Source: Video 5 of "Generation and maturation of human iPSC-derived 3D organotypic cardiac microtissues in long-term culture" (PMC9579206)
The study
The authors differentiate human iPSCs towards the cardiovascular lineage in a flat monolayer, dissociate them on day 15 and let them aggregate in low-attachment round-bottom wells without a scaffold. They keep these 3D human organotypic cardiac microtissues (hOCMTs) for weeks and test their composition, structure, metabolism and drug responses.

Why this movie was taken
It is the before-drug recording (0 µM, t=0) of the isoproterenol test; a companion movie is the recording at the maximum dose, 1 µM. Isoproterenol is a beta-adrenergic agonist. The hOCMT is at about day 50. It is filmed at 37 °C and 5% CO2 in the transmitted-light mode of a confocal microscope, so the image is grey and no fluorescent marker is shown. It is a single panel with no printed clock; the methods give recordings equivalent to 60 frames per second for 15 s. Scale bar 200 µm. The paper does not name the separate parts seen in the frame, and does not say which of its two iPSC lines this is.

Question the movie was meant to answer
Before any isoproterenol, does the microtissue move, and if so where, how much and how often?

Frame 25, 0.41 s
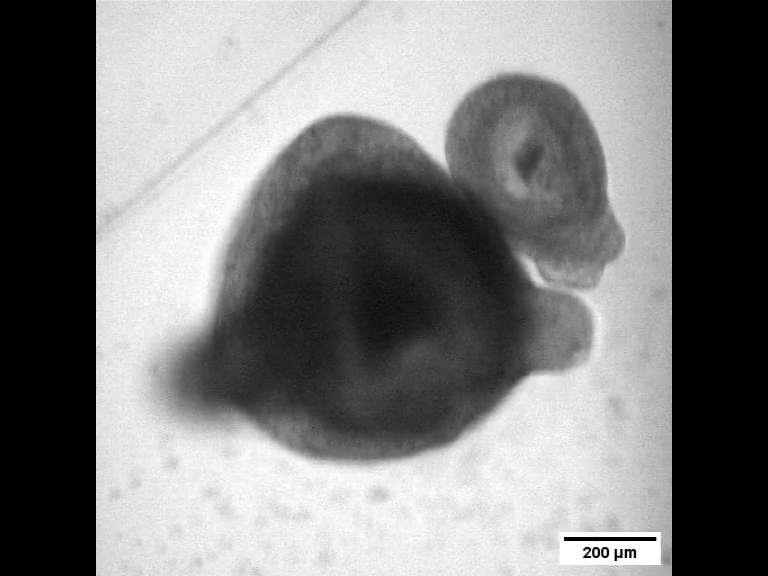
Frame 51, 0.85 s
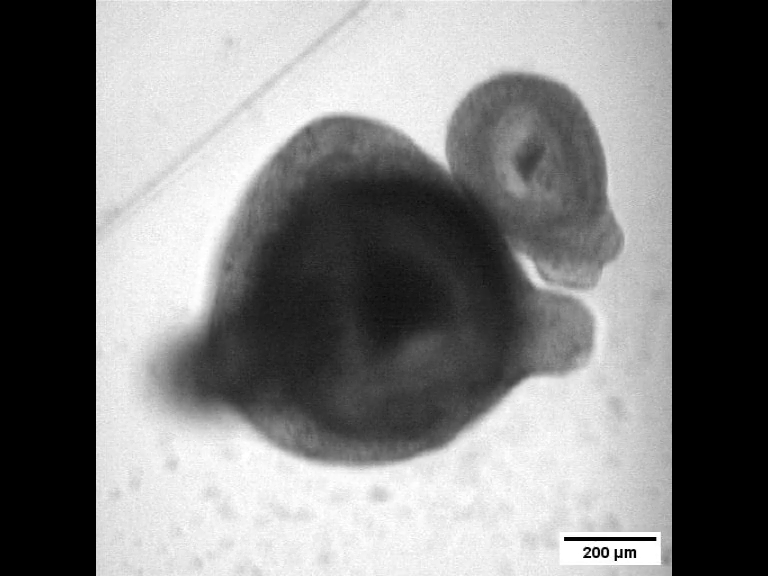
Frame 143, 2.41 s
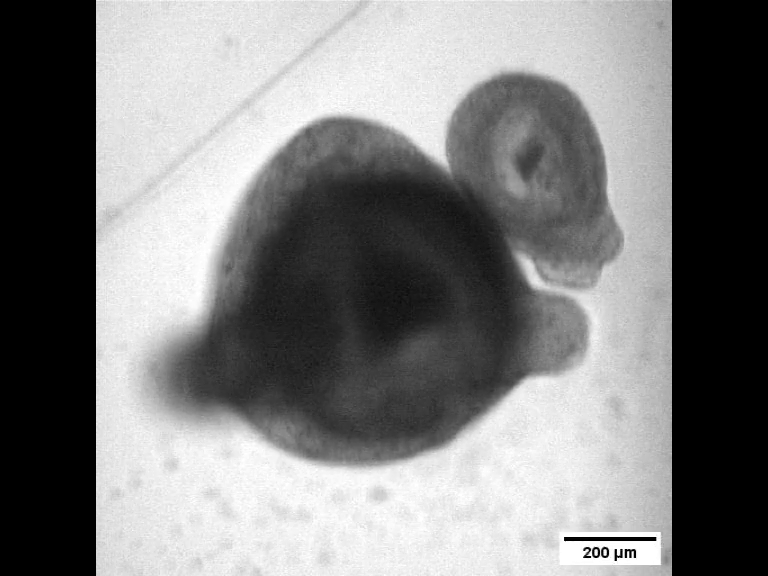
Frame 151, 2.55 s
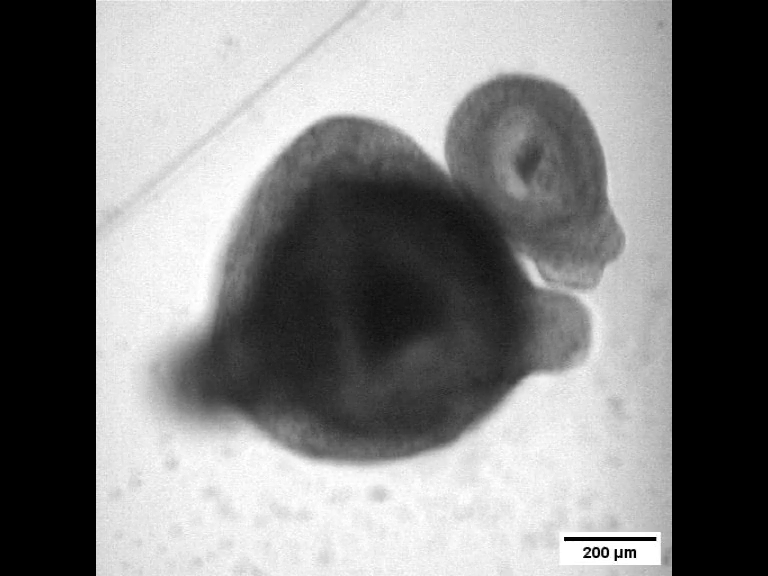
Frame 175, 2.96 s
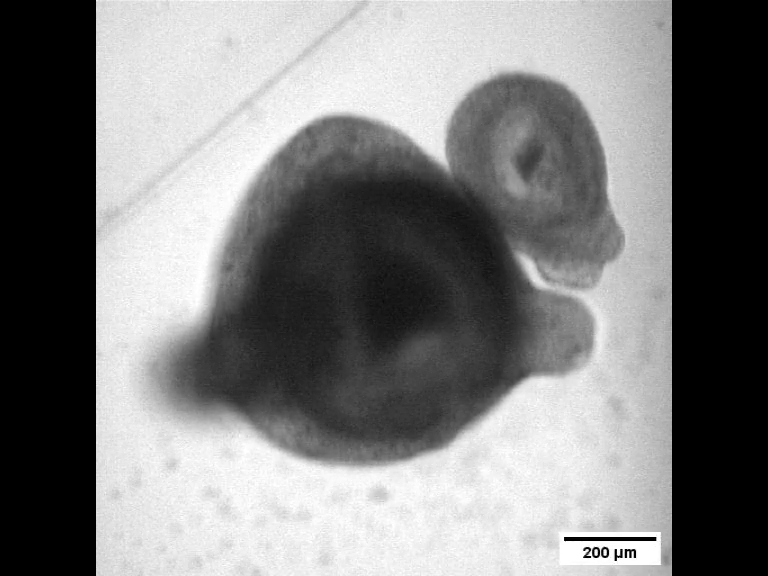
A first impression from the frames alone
Activation looks stepped: lobe and upper margin move almost together, the flank follows just under 0.1 s later. Seen: in all seven beats the lobe draws in and the upper margin dips by 4-6 µm within about 0.03 s, while the flank stays still and then shortens just under 0.1 s after the lobe. Examples are 2.41 against 2.55 s, 9.32 against 9.49 s and 11.67 against 11.84 s. Inference: a uniformly slow wave should reach intermediate tissue at intermediate times, so a quick field plus a late field suggests a local delay, such as a poorly coupled or fibrous boundary or a winding path. Caveat: the upper margin may be pulled passively, and motion onset is not electrical activation. A stable, one-to-one regional delay in a scaffold-free tissue is not mentioned in the background.

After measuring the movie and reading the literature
Late-moving flank: graded motion, no visible step
In all seven beats one side of a beating heart-cell clump draws in about 0.09 s after a small lobe twitches, but the timing rises smoothly along the edge and most of it follows from the whole clump shifting down and then sideways, so the movie shows no sudden step and cannot say whether electrical activation is delayed.

A beating clump of heart cells lying free in a well can move at an edge because that edge contracts or because another part drags it. The deciding test, voltage or calcium imaging, cannot be run on this movie, so nothing below measures activation.

The lag is real. In 7 of 7 beats of one tissue the upper margin reaches half its excursion 8-13 ms after the lobe, the flank at 73-93 ms and the bottom at 123-139 ms, with the shoulder in between. The background patch shows no beat. The lobe tip draws in about 18 um, more than stated.

A step in motion was seen in 0 of 7 beats. Timing climbs by at most 18-23 ms over any 52 um of rim, while a sharp synthetic step was recovered as sharp. However, an 80 ms step blurred elastically over 80-120 um would produce the same gradient. The gradient removes the evidence for a step; it does not disprove one.

Nor does the flank wait. In 7 of 7 beats it has slid about 2 um along its own edge while its inward motion is just starting, and two flank-rim segments then lengthen in-plane instead of shortening. The body first moves down and shrinks, then moves about 11 um right; an upward-facing edge shows the first movement and a left-facing edge the second. Fitted without the left side, the rest of the body explains 93-96% of its displacement and predicts 49-68 ms of its 74-93 ms lag, in 6 of 6 beats.

Several results go against a wholly passive flank. About 24 ms of lag remains in 6 of 6 beats. The upper margin cannot be predicted from the rest, and simpler rigid models fail. The bottom shortens late. In Video 6, apparently the same tissue under isoproterenol, one rim segment shortens about 10% in 12 of 12 beats, although its match to the Video 5 flank is uncertain. The order repeats there with a flank lag near 30 ms, with drug and pose mixed. Video 7 also shows lags; Video 3 is unclear.

The paper plots whole-field traces and rates only. In human cell sheets, motion order is already known not to follow excitation order, and true step delays near 100 ms are known across fibroblast spheroids.

Verdict: a graded mechanical lag is confirmed in one tissue; stepped activation and a poorly coupled boundary are unsupported and untested.

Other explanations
1. Continuous slow spread of activation. For: graded times in 7 of 7 beats; shorter lag under isoproterenol (drug and pose mixed). Against: early tangential flank motion and stretch; apparent edge speed about 0.4 cm/s (about 310 um in 75 ms) against an electrical median of 3.70 cm/s in PMC11838751. About 15% as main cause.
2. Local conduction step at a fibrous or poorly coupled boundary (first reader). For: about 100 ms step delays across fibroblast spheroids; non-myocyte rims and domains in this tissue type; 24-25 ms unexplained lag; elastic blur could hide it. Against: no step in motion in 7 of 7 beats, interior at intermediate times, early flank motion; no boundary is seen or stained in this specimen. About 12%.
3. Regions with different intrinsic twitch speed. For: lobe tip peaks at 47 ms, flank near 190-200 ms. Against: not separable from 1 here. About 6% alone.
4. Acquisition or codec artefact. For: keyframe pulses. Against: still background, seven overlaid beats, same order after rotation in Video 6. About 2%.

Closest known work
Nearest: PMC7511828 (opened passages): hiPSC-cardiomyocyte sheets with field potentials and motion vectors; contraction onset order did not match excitation order and the central region may be passively stretched. Same: regional motion timing and the warning against reading it as activation. Differs: 2D sheet with electrical recording.
PMC5929561 (opened passages): fused rat spheroids, voltage mapped; step delay 102 +/- 27 ms across fibroblasts against 5.9 ms across myocytes. Same: scaffold-free, delay size. Differs: built boundary, true electrical step.
PMC6895104 (opened passages): image-correlation maps of contraction origins, synchronicity and propagation. Same kind of measurement, different tissue.
PMC11838751 (opened passages): 3D electrical isochrones in cardiac organoids; isoproterenol raises median velocity 3.70 to 4.82 cm/s. Same: regional timing and drug direction. Differs: electrical.
PMC9901774: listing only, not opened.
Left as new: only the description of a graded lobe-to-flank-to-bottom motion sequence in this one unpatterned human tissue.

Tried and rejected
Pulses every 1.85 s, first taken for a second rhythm: present in the background, likely codec keyframes. Shift-only and shift-plus-rotation models: fail on the arc. Upper margin predicted from the rest: fails, 59% of displacement. Stretch of the shoulder segment: mixed, not claimed. Rim strain in Video 6: one segment shortens 9.7%, against passive flank, correspondence uncertain. Edge timing where displacement changes sign: unreliable. Noise test for line scanning: mild excess only, undecided. Use of the sharp synthetic step alone to exclude an electrical step: withdrawn after the elastic-blur model.

